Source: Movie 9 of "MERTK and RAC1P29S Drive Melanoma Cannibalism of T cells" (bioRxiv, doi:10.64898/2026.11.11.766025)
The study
The authors co-culture human melanoma cell lines with Jurkat T cells (a human leukaemia T cell line), living or heat-killed, and ask how the melanoma cells interact with them and whether the RAC1 P29S mutation, which hyperactivates the actin regulator RAC1, matters. Patient-derived IGR1 cells, which carry this mutation (and BRAF V600E), are compared with a line reverted to normal RAC1.

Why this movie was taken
It is a magnified view from the live imaging of IGR1-RAC1 P29S cells with T cells that were alive when added. Melanoma cells are labelled with CellTrace-CFSE (green) and Jurkat cells with CellTrace-Far Red (magenta), overlaid on brightfield (grey). Single panel, labelled with the line name. Each frame is a single confocal slice (20x air objective, 37 °C, 5% CO2), 1.5 min apart; the printed clock runs from 0.0 to 177.0 min, relative to the first frame shown, not to the start of co-culture. Scale bar 20 µm.

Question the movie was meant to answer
How do the melanoma cells and the Jurkat T cell material behave towards each other over about three hours, and where does the magenta material end up?

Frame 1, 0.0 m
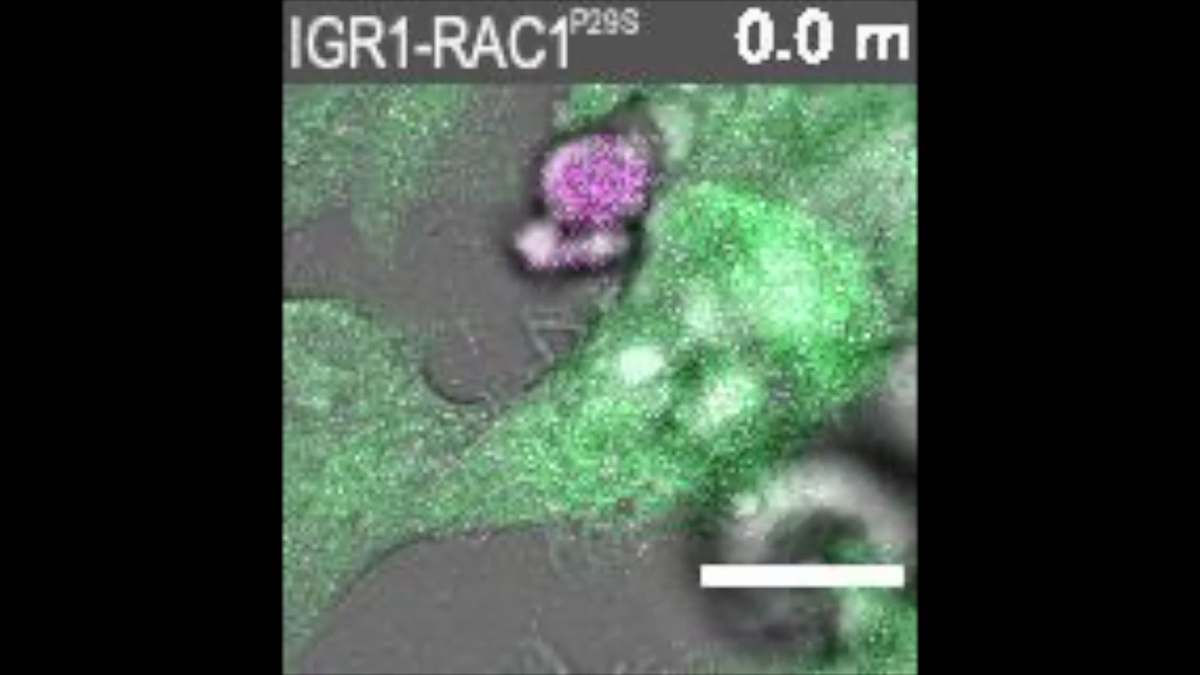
The melanoma cells are adherent, spread cells that move and probe by polymerising actin at their edges. RAC1 normally switches this on transiently, through WAVE and Arp2/3, to build lamellipodia and ruffles; the fast-cycling P29S form stays GTP-bound too readily. In professional phagocytes the same machinery builds the cups that engulf dying cells, so the experiment asks whether these tumour cells merely touch T cell material, are attacked by it, or take it up. CFSE and Far Red bind intracellular proteins covalently, so each reports which cell material came from, not whether that cell is alive.

At the start, the T cell material is outside the melanoma cells, lodged in a gap against the edge of a large CFSE-labelled cell. It consists of a round Far Red body about 10 µm wide, near Jurkat size, with smaller, refractile, more weakly labelled lobes beside it. These look like blebs or apoptotic bodies, so this T cell is probably dying although it was alive when added, but debris from another cell is possible. The large melanoma cell is well spread, with pale inclusions, possibly vacuoles, lacking clear Far Red. Fine strands in the gap are probably retraction fibres or filopodia. No engulfment is evident yet.

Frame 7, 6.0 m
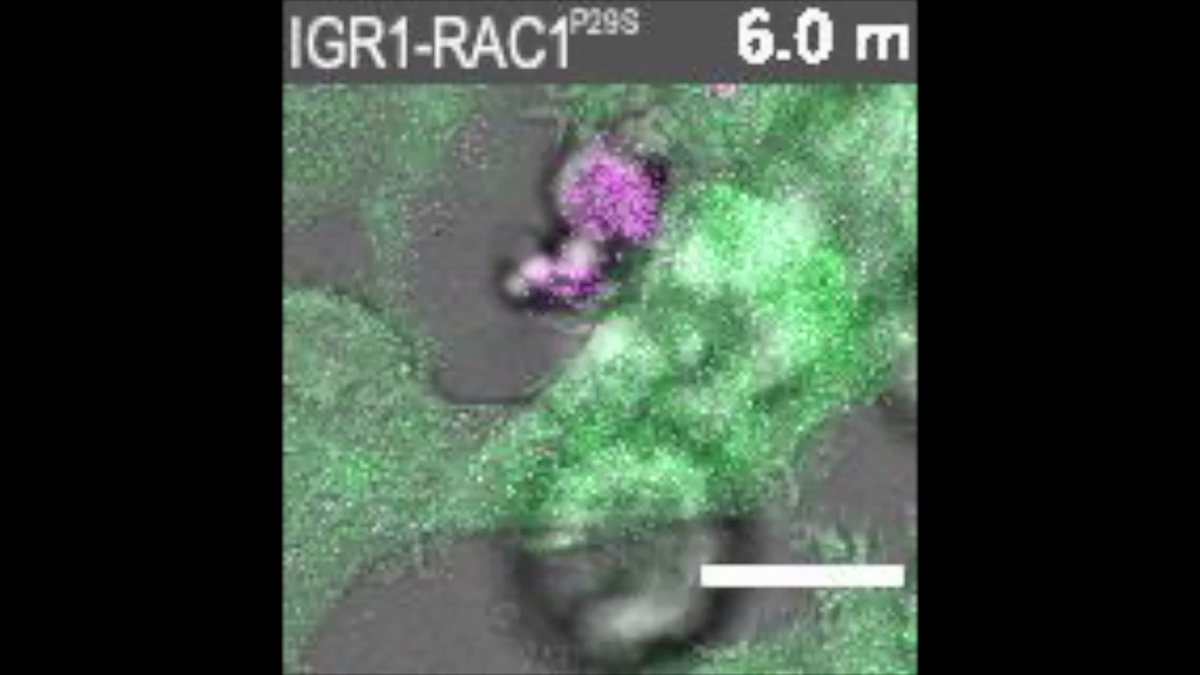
The T cell material stays outside but is not inert. Its smaller lobes change shape and arrangement at nearly every time point, as expected if a dying cell's actomyosin cortex is still driving blebs, although loose fragments pushed about by neighbours could look similar. The main Far Red body moves only about 2 µm, ending less round and closer against the CFSE-labelled cell, which could reflect adhesion, crowding or its own cortical contraction. Both parts keep their Far Red, and no melanoma cup surrounds them.

The large melanoma cell is remodelling: its pale inclusions shift and fade, and its margin bulges beside the lobes. The straight fine strands in the gap are lost, consistent with retraction of thin protrusions, and by 6 min a fine curved fold reaches from the bulging margin to just below the lobes, probably a small new ruffle. This is active edge behaviour, but a single slice cannot show whether it is aimed at the T cell.

A large, out-of-focus round cell without clear Far Red travels nearly 20 µm along the melanoma cell's far side, probably a loosely attached cell drifting above the layer.

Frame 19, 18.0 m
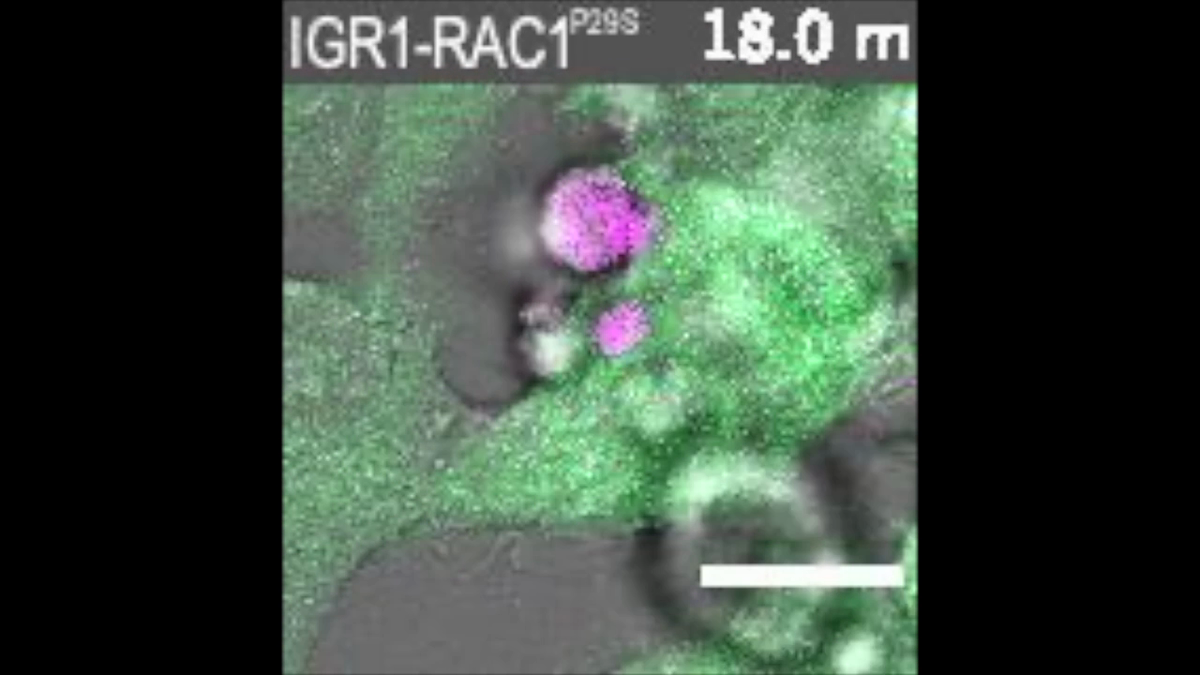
The large melanoma cell appears to take up a first piece of T cell material. At 10.5–12 min a thin, weakly CFSE-labelled fold rises from its margin into the space beside the lobes, while the nearest lobe hangs down to within a few micrometres of the edge. One time point later, at 13.5 min, an elongated Far Red fragment, about 6 by 3 µm, lies within the margin, with a thin CFSE-labelled strip between it and the other lobes. It rounds up to about 5 µm by 15 min, and at 18 min CFSE-labelled cytoplasm surrounds it in this slice. A RAC1-driven, Arp2/3-branched veil folding over a lobe, which then relaxes in a vacuole, would explain this speed and rounding. The moment of separation fell between frames, and one slice cannot exclude a fragment trapped in a fold or lying above or below the cell.

The main T cell body pushes a blunt bulge against the melanoma edge from 9 to 16.5 min, then largely draws it back and rounds up by 18 min, still outside. This is more like cortical activity of its own than capture. The remaining lobes show little Far Red at 18 min, more likely because they left the focal plane than because they leaked labelled protein.

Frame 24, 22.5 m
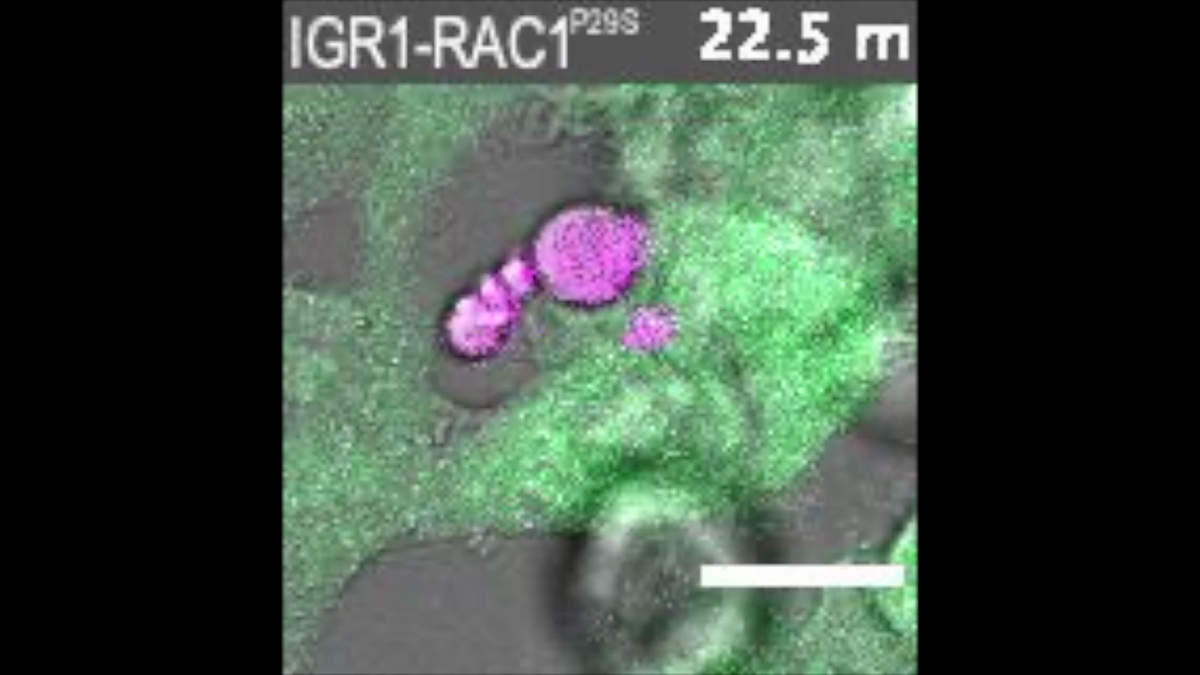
The large melanoma cell seems to keep hold of its first T cell fragment and carry it inward. The fragment moves almost 3 µm away from the gap, still surrounded by CFSE-labelled cytoplasm and still strongly Far Red. Movement with the cell supports uptake into a vacuole, probably drawn in by actin flow or motors, though a piece stuck to the cell surface could travel the same way. Its retained label gives no sign of digestion yet.

The remaining lobes regain Far Red by 19.5 min, which supports focal drift rather than leakage. They now form a beaded chain reaching the main body, suggesting that they belong to one fragmenting T cell. Dying T cells are known elsewhere to break up along membrane protrusions, but touching blebs could look alike.

The melanoma cell spreads a thin, weakly CFSE-labelled sheet with fine ruffles between this chain and the fragment, as expected of a lamellipodium. The main body shifts about 3.5 µm alongside it but remains outside, with no closed cup.

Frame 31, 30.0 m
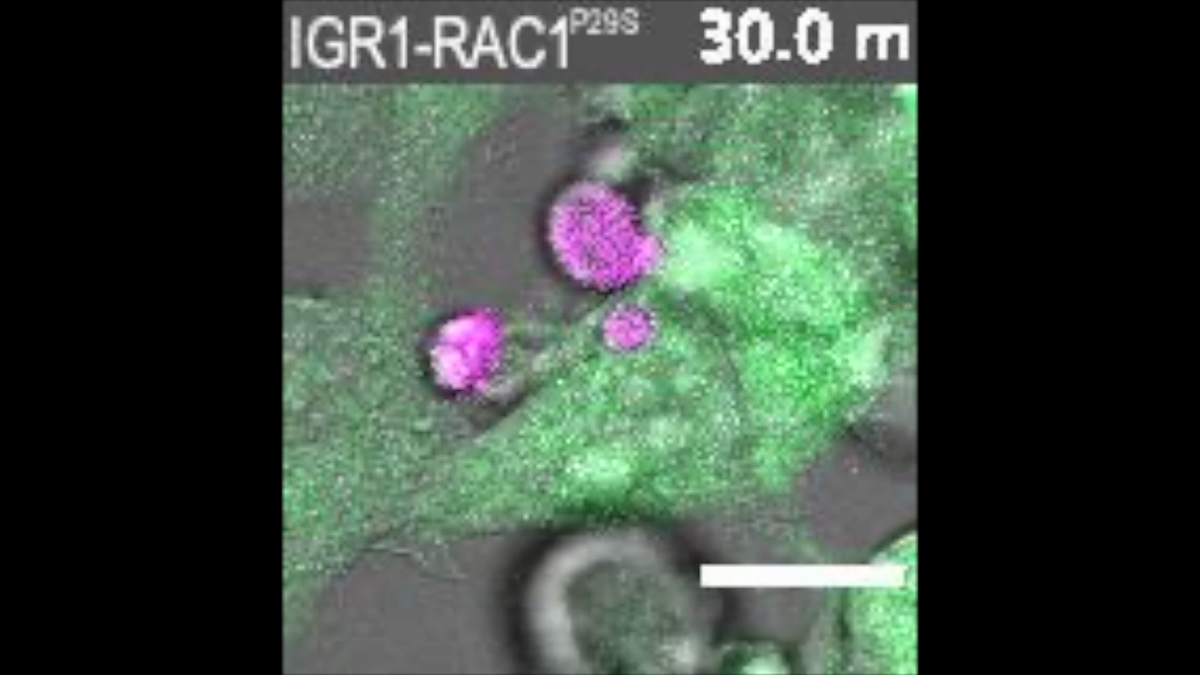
The large melanoma cell still holds its first T cell fragment, which now looks more like a piece inside a vacuole: it rounds to about 5 µm, keeps its Far Red and sits in CFSE-labelled cytoplasm with a thin dark rim. It has not gone deeper, as it drifts about 2 µm back toward the gap; this weakens my earlier idea of inward transport. The thin sheet withdraws by 24 min, leaving a straight, taut margin close to the fragment, probably as actomyosin tension replaces protrusion.

The outer lobes lose contact with the main T cell body, shift away from this margin and compact into a cluster by 30 min. Fine strands span the space, possibly retraction fibres or tethers. Their Far Red dims around 27 min and returns, so they probably moved through focus.

The main body repeatedly forms a small bulge against the melanoma cell. This could be a bleb or a piece being pulled, but none detaches and no cup closes.

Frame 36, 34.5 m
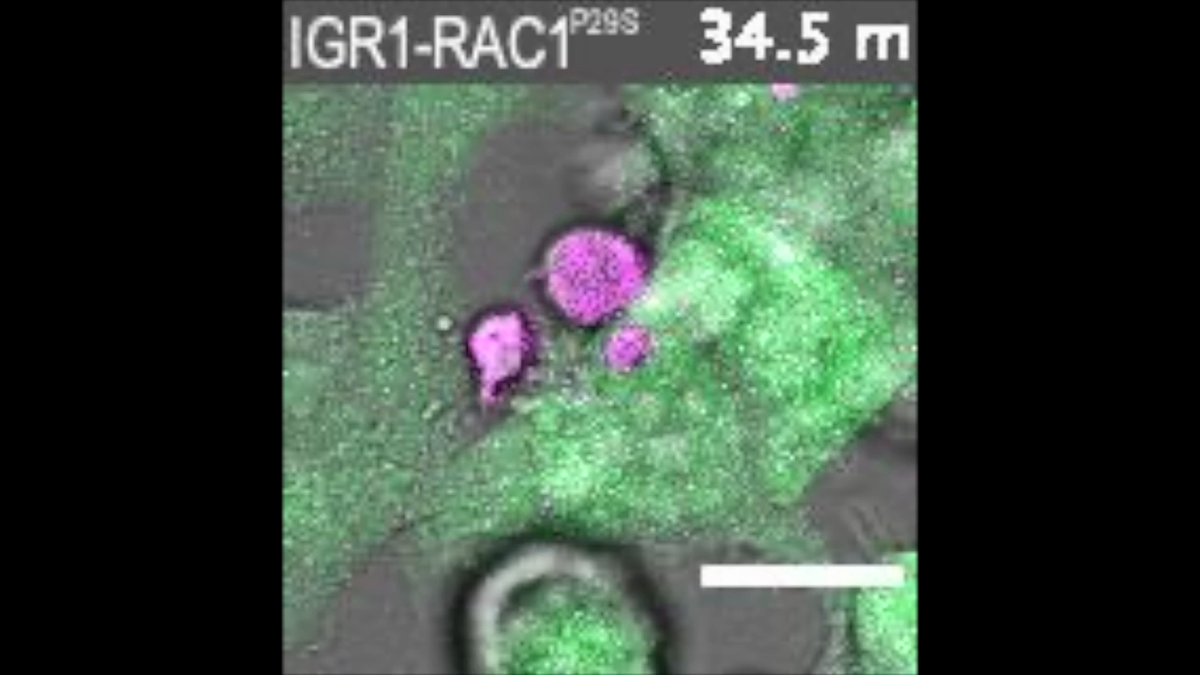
The large melanoma cell's hold on its first T cell fragment now looks less secure. From 31.5 min the fragment lies right at the cell margin, with little CFSE-labelled cytoplasm on its gap side, and by 34.5 min it is slightly elongated. My earlier reading of a fragment inside a vacuole was therefore too firm: it may sit in an open cup or fold, although a vacuole near a retracting edge is still possible.

The T cell pieces draw together. The main body reabsorbs its bulge by 31.5 min, more like a retracting bleb than a piece being torn off, then shifts about 4 µm toward the fragment. The outer lobes stretch into a tail, flatten, and move back toward the melanoma cell. Curved ruffles in the gap, and a weakly CFSE-labelled sheet replacing the taut margin by 34.5 min, suggest renewed actin protrusion, which may be pulling them in. No new uptake is visible.

The drifting round cell shows clear CFSE, so it is probably a rounded melanoma cell.

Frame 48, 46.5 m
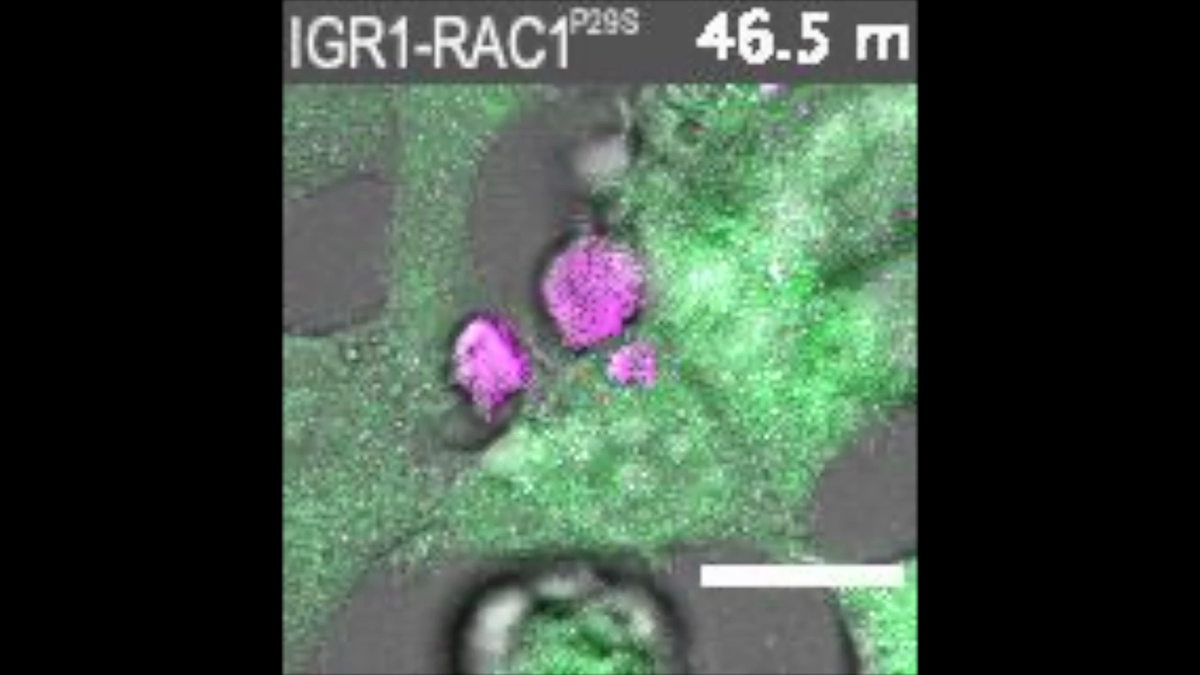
The large melanoma cell neither swallows nor releases its first T cell fragment. The fragment keeps its Far Red and sits at the margin next to the gap, moving only about 2 µm and becoming less smoothly round by 46.5 min. Twelve minutes at the edge fits a stalled open cup, or simple adhesion, better than transport in a sealed vacuole.

The melanoma margin keeps cycling. It is fairly straight at 36 and 42 min, then a thin, weakly CFSE-labelled sheet again reaches along the gap side of the fragment by 46.5 min. This is probably actin protrusion alternating with contraction, but it closes over nothing.

The outer lobes draw in their tail and consolidate into one strongly Far Red, irregular body. Small refractile vesicles and a pale bulge come and go at its edge, probably blebs. The main body stays outside and becomes slightly tapered toward the fragment.

The rounded melanoma cell's outline turns lobed, suggesting cortical blebbing, although it is out of focus.

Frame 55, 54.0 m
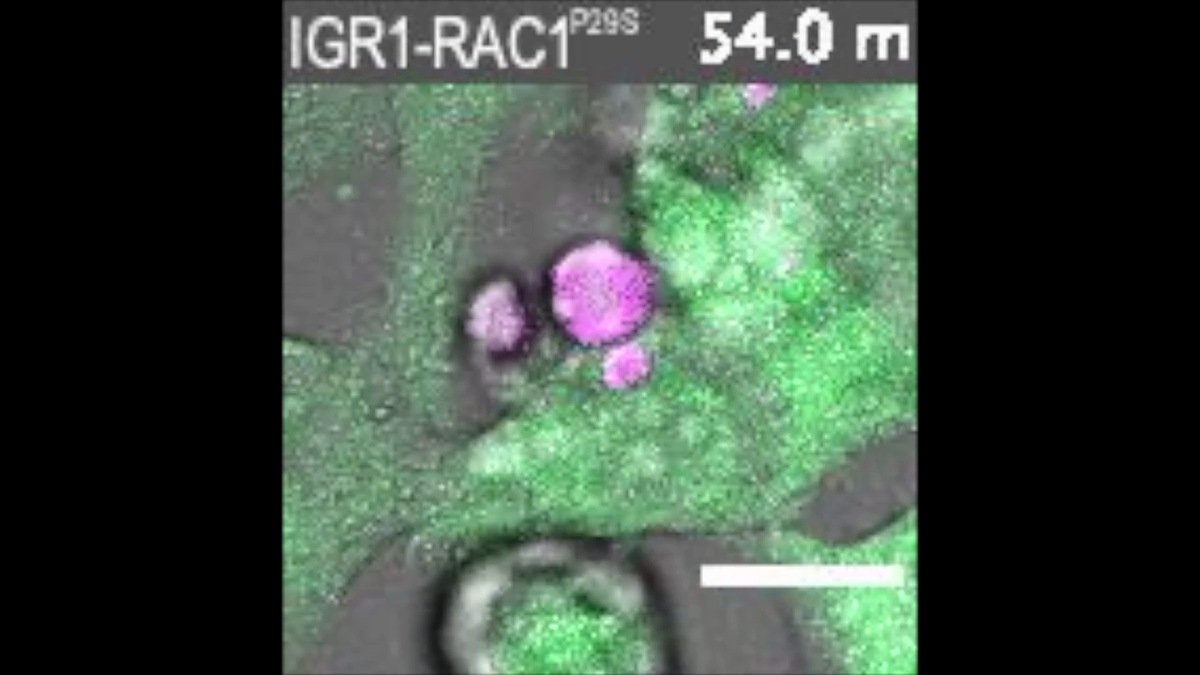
The large melanoma cell still keeps its first T cell fragment at the margin without closing over it. The fragment stretches by 52.5 min, then is compact and round at 54 min, touching or nearly touching the main T cell body. Such exposure fits an open cup or surface adhesion, with shape changes from membrane tension or local actin forces; one slice cannot separate these.

The outer T cell body moves away from the melanoma edge, about 4 µm mostly between 49.5 and 51 min, so my idea that ruffles were pulling it in looks weaker. Curved membrane folds and fine strands appear where it had been, possibly melanoma ruffles or tethers. Its dimming and dark rim at 54 min suggest it is rising out of focus rather than losing label. The main body bulges toward it at 48 min, then rounds up and stays outside.

Elsewhere, CFSE-labelled margins spread into a neighbouring gap, and small Far Red pieces recur over CFSE-labelled cytoplasm farther from the cluster. These could be earlier-ingested or adherent T cell debris.

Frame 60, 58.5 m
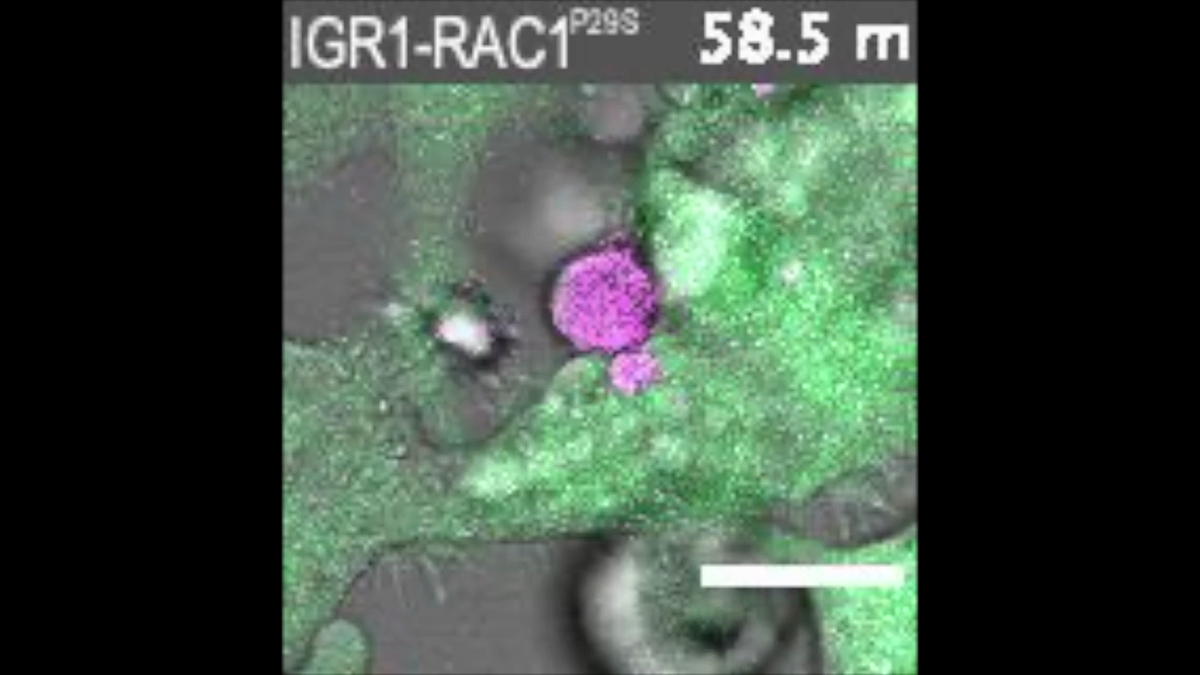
The outer T cell body now engages a second melanoma cell, the thinly spread one across the gap from the large cell. It moves about 3 µm onto that cell's margin, elongates, and by 57 min fine spikes radiate around it. By 58.5 min weakly CFSE-labelled, ruffled membrane borders much of it. Filopodia and ruffles gripping the body would fit an early phagocytic cup, but retraction fibres or tethers from the T cell itself could look similar. Its Far Red is strong at 55.5 min, then gives way to a small refractile spot, more likely through tilting or leaving focus than through digestion; uptake is not shown.

The large melanoma cell pushes out a rounded CFSE-labelled lobe beside its first fragment by 58.5 min, probably local protrusion, but the fragment still touches the main T cell body. That body tapers toward it around 57 min and remains outside.

The rounded melanoma cell drifts roughly 14 µm and loses CFSE in this slice, consistent with moving out of focus.

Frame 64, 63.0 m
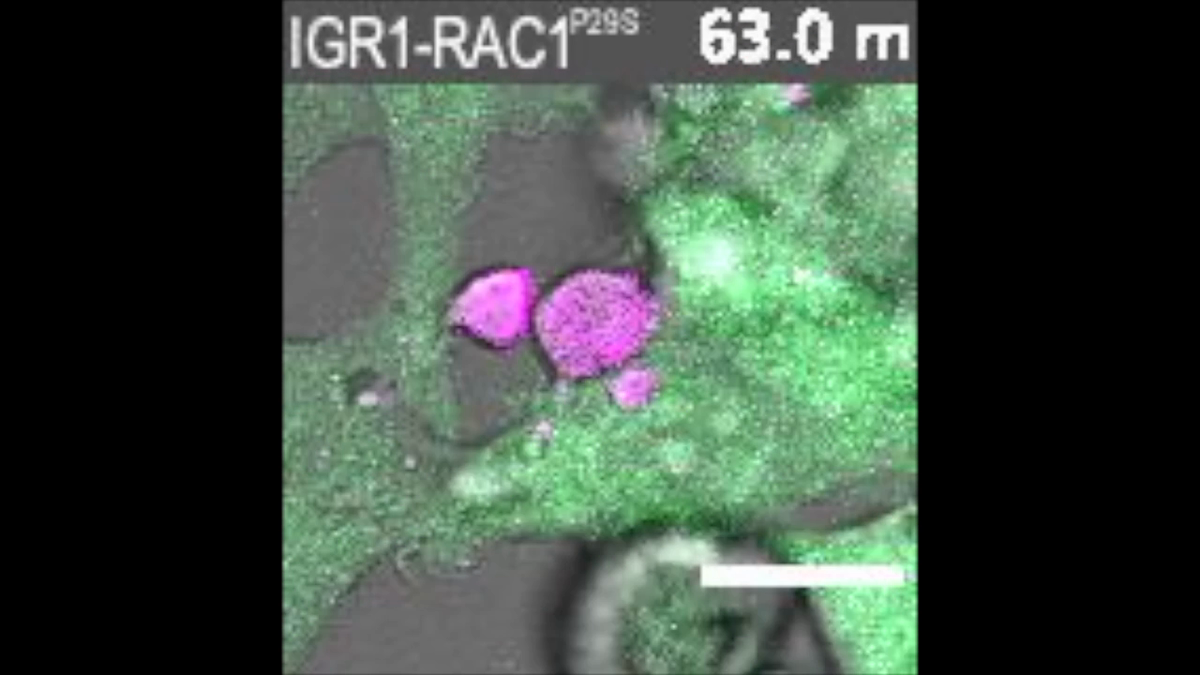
The outer T cell body comes off the second melanoma cell instead of being engulfed, so the contact I read as a possible early phagocytic cup was at most transient. At 60 min it is still a refractile, out-of-focus sphere over that cell. It then shifts about 10 µm into the gap by 61.5 min and, at 63 min, a strongly Far Red, tapered body of matching size lies against the main T cell body. Such a fast jump suggests a loosely held body swinging or drifting. The returning label argues against digestion, although it could be a different piece.

A small Far Red particle remains over the second melanoma cell, beside a CFSE-labelled fold at 61.5 min. It may be a shed bleb or a bite-sized piece.

The large melanoma cell's lobe retracts by 60 min, leaving a taut margin. The first fragment and main body shift 2–3 µm toward its interior, but neither is enclosed. A tiny Far Red speck within its margin at 63 min could be new uptake or surface debris.

